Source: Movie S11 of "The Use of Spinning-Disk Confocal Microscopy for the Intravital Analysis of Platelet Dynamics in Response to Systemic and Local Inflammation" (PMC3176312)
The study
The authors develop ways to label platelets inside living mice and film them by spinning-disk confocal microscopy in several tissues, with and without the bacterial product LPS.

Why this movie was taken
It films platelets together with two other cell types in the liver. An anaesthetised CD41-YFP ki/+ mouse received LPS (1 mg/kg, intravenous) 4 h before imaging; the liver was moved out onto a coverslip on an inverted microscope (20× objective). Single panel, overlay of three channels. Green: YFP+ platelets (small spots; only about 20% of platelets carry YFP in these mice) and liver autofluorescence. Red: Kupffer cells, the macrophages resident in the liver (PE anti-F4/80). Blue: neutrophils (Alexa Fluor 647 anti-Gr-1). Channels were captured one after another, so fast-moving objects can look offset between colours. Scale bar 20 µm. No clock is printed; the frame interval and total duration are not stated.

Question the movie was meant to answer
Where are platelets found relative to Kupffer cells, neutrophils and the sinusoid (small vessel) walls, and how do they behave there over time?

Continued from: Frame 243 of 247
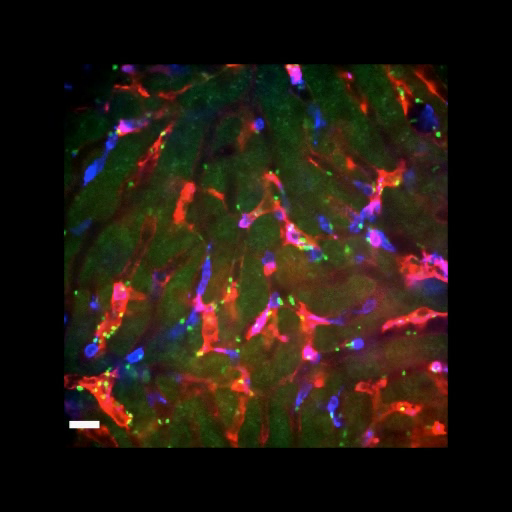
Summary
Four hours after LPS, liver sinusoids act as flowing channels lined with adhesive surfaces. Kupffer cells and neutrophils occupy them, and CD41-YFP platelets pass, attach, shift or leave. No clock is given; fresh images appear every six frames from frame 8, giving 41 independent looks. Flow showed as brief streaks, as at frames 8, 14, 26 and 32. The heavily loaded lower-left Kupffer cell kept a platelet group that gathered toward its lower end by frame 69. A group on a neutrophil moved about 16 µm toward and onto a Kupffer cell's tip (frames 86–122), then was lost. Beside the small central macrophage, platelets shifted about 10 µm along a narrow sinusoid (frames 164–194). A chain formed by frame 164 and left two persistent spots. Neutrophils mostly reshaped in place, but one beside the upper-left Kupffer cell crawled about 12 µm over the movie and met its neighbour around frames 146–164.

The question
The movie answers this partly. Platelets lie on Kupffer cells, on neutrophils and along sinusoid walls, and unattached ones pass between them. Ten looks later, about 91% of bright sites on Kupffer cells still held signal, 85% on walls and 55% on neutrophils alone, against 15% expected by chance. Reshaping neutrophils may lower their figure, and autofluorescent spots may raise the others. Kupffer cells and walls are therefore the lasting holds. Some walls keep a lone platelet from frame 1 to 243; in septic rats too, platelets stick in sinusoids within an hour (PMC1550823). Individual platelets cannot be followed between sparse images, four-fifths are unlabelled, focus drifts, and endothelium has no marker of its own. The paper's film of an untreated liver shows few neutrophils and about 34 bright spots per look against 91 here, with 68% against 96% still present one look later. That fits an LPS effect, but two films, with image intervals unstated for this one, cannot prove it.

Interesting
1. Kupffer cells differ lastingly in platelet load: the lower-left cell stays loaded while the upper-middle one showed one spot in the first image and one at frame 236. Activation, adhesive deposits or local flow could explain this. I am fairly sure of the difference, not its cause. Label all platelets, fibrin and von Willebrand factor, and measure flow beside each cell.

2. Platelets appear to slide from cell to cell: the group that reached a Kupffer cell's tip, and a strand platelet that moved about 7 µm onto a rounded cell (frames 140–164). Flow drag over short-lived bonds, or movement of the cells' own membranes, could carry them. Confidence is moderate to low. Photoconvert single platelets and film faster in three dimensions, with integrin or GPIb blockade.

3. On the Kupffer cell at the top, Gr-1 overlap grew from about 9 to 51 µm² while the F4/80 outline held still. A neutrophil crawling under the macrophage, or being engulfed, would fit. Other rounded cells carry both markers from the start, and could be monocytes, since the common Gr-1 antibody also binds Ly6C (PMC4220669). The growing overlap is clear; its meaning is not. Use Ly6G, Ly6C and CX3CR1 markers with optical sections.

